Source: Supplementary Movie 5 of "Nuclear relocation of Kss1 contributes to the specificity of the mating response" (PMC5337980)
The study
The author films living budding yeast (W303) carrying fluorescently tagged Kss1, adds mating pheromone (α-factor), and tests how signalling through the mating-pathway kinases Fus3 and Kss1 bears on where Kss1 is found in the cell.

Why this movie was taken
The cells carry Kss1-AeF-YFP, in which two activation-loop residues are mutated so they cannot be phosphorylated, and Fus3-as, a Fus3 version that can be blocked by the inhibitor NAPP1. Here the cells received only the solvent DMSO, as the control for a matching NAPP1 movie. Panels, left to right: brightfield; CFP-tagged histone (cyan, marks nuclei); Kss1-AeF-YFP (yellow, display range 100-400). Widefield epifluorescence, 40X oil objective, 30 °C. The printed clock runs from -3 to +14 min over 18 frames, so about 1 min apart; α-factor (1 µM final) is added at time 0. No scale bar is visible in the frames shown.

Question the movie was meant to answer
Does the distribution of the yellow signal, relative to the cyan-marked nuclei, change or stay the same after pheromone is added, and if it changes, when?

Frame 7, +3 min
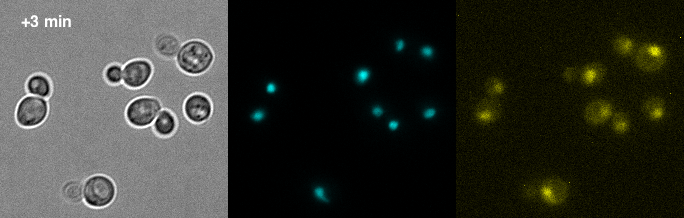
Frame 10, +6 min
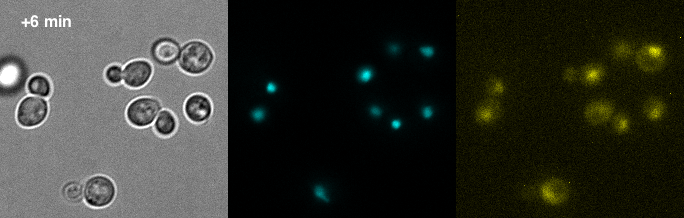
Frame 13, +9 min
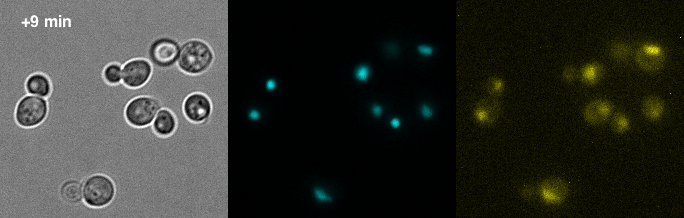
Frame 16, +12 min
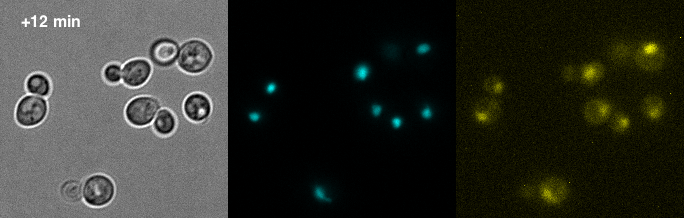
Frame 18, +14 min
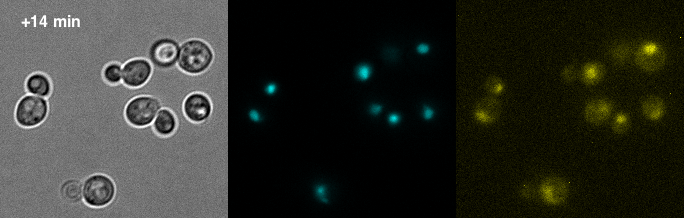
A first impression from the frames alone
Unphosphorylatable Kss1 partly loses its nuclear concentration after pheromone. Kss1-AeF peaks over the histone-marked nuclei are stable through +1 min, become weaker in most cells by +2 to +3 min, and stay lower to +14 min. The leftmost mother is the cleanest case: late in the movie its histone spot is at least as compact and bright as at the start, yet its Kss1-AeF peak is weaker. The mutant cannot be phosphorylated on its activation loop, so its own activation cannot be the trigger. A trans effect of Fus3 on nuclear anchors such as Ste12 or the Digs is an inference. The matching NAPP1 movie shows no median fall, which supports it, although some nuclei there also dropped.

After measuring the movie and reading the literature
Mutant Kss1 partly leaves nucleus after pheromone
In 6 of 8 measurable cells of one movie, a Kss1 that cannot itself be activated lost part of its nuclear enrichment within minutes of adding mating pheromone, and the source paper already reports this and shows that it needs activity of the sister kinase Fus3.

Untested first: no material here combines Kss1-AeF with loss of Ste12 or Dig1, or gives these cells medium without pheromone. The anchor mechanism in this mutant is therefore inferred. The movie is one field with eight usable cells.

When yeast sense mating pheromone, Kss1 partly moves out of the nucleus. This movie asks whether Kss1 must itself be activated to leave. Here it cannot be, because both activation-loop residues are mutated, while Fus3 is left active.

The fall is real. Nuclear YFP relative to the cell's own total was flat to +1 min, then 0.86 at +2 and 0.84 at +3 min by two measures. Late values are below 0.95 in 6 of 8 cells by one measure and 8 of 8 by the other, and below 0.90 in 5 of 8 by both. Whole-cell YFP stays at 93-97% and median histone brightness is steady, so bleaching and focus are not the main cause. They do matter: raw nuclear YFP exaggerates the fall, the index follows histone brightness within most cells, one bud simply leaves focus, and one nucleus is saturated. The leftmost mother falls with a sharp histone spot, but its total YFP also drops by 12%.

The controls point the same way with limits. With Fus3 inhibited, 1 of 10 cells falls below 0.90, and the difference from DMSO holds in unsaturated cells (p=0.014 and 0.004). Yet inhibited cells are not perfectly flat: 3 to 5 of 10 dip below 0.95 early. Cells lacking Ste5 (0 of 3) or Ste11 (0 of 8) do not fall below 0.90, but only one cell in each is unsaturated. All 5 wild-type cells fall, more strongly. In Movie 9, 3 of 3 in-focus cells fall and 2 of 3 return after inhibitor.

The best explanation is that active Fus3 works in trans, probably by breaking the Ste12-Dig1 anchor. The Fus3 requirement rests mainly on the paper's larger counts: Fig. 2c (no response in fus3-delta) and Fig. 2d (DMSO 456 cells, NAPP1 398 cells, with a small residual fall). Anchor evidence comes from other Kss1 alleles (Fig. 3; Supp. Fig. 3).

The paper's text states this result and cites this movie. An earlier study describes a related principle for Fus3. The one loose end, partial recovery of Kss1-AeF in Figs 2c and 2d, did not appear in this movie (p=0.95 and 1.0). The finding is correct and is the paper's own; nothing is left as new.

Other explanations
(1) Photobleaching, about 5% as main cause: whole-cell YFP falls only 3-7%, both indices cancel even bleaching, and the change is a step at +2 min; NAPP1 cells lose similar signal with a much smaller change. (2) Focus drift, about 5% as main cause: median histone is steady, but the index does follow histone brightness within most cells, so focus adds to the wobble; it fully explains the upper-right bud. (3) Liquid addition, about 2%: NAPP1, ste5 and ste11 cells get the same addition and rarely fall (1 of 10, 0 of 3, 0 of 8 below 0.90); the last two are mostly saturated here, and the paper's 360 and 906 cells are flat (Fig. 2a). (4) Kss1's own activation, about 1%: the AeF mutation, and the flat fus3-delta curve in Fig. 2c. (5) Degradation instead of release: whole-cell YFP stays 0.93-0.97, against it; my cytoplasm values are too noisy to show a matching rise. The paper plots a small rise for wild-type Kss1 only (Supp. Fig. 1c).

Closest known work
PMC5337980 (source, opened): same strain, same movie, same result and proposed mechanism. Nothing in the finding is left as new. PMC2219999 (opened, passages only): non-phosphorylatable Fus3 still accumulates in the nucleus after pheromone if functional Fus3 or Kss1 is present, and Dig1/Dig2 help hold phosphorylated Fus3. Same principle of an unphosphorylatable MAPK moving through an active partner; differs in kinase and direction. The source's Supp. Fig. 1 disputes Fus3 accumulation.

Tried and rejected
Nucleus/cytoplasm ratio with watershed cytoplasm: late 0.68-0.75 here, but unstable, with too few cytoplasmic pixels in some cells; in the NAPP1 movie the related nucleus-minus-cytoplasm measure dips as low as 0.63 in single frames, so it was not used for the comparison. Bleaching and focus as main causes: rejected. Recovery in this movie: tested, not found. A first comparison of Movie 5 with Movie 9 (p=0.57) mixed in frames after NAPP1; restricted to frames before it, Movie 9 falls further (p=0.024 disk, 0.012 mask).

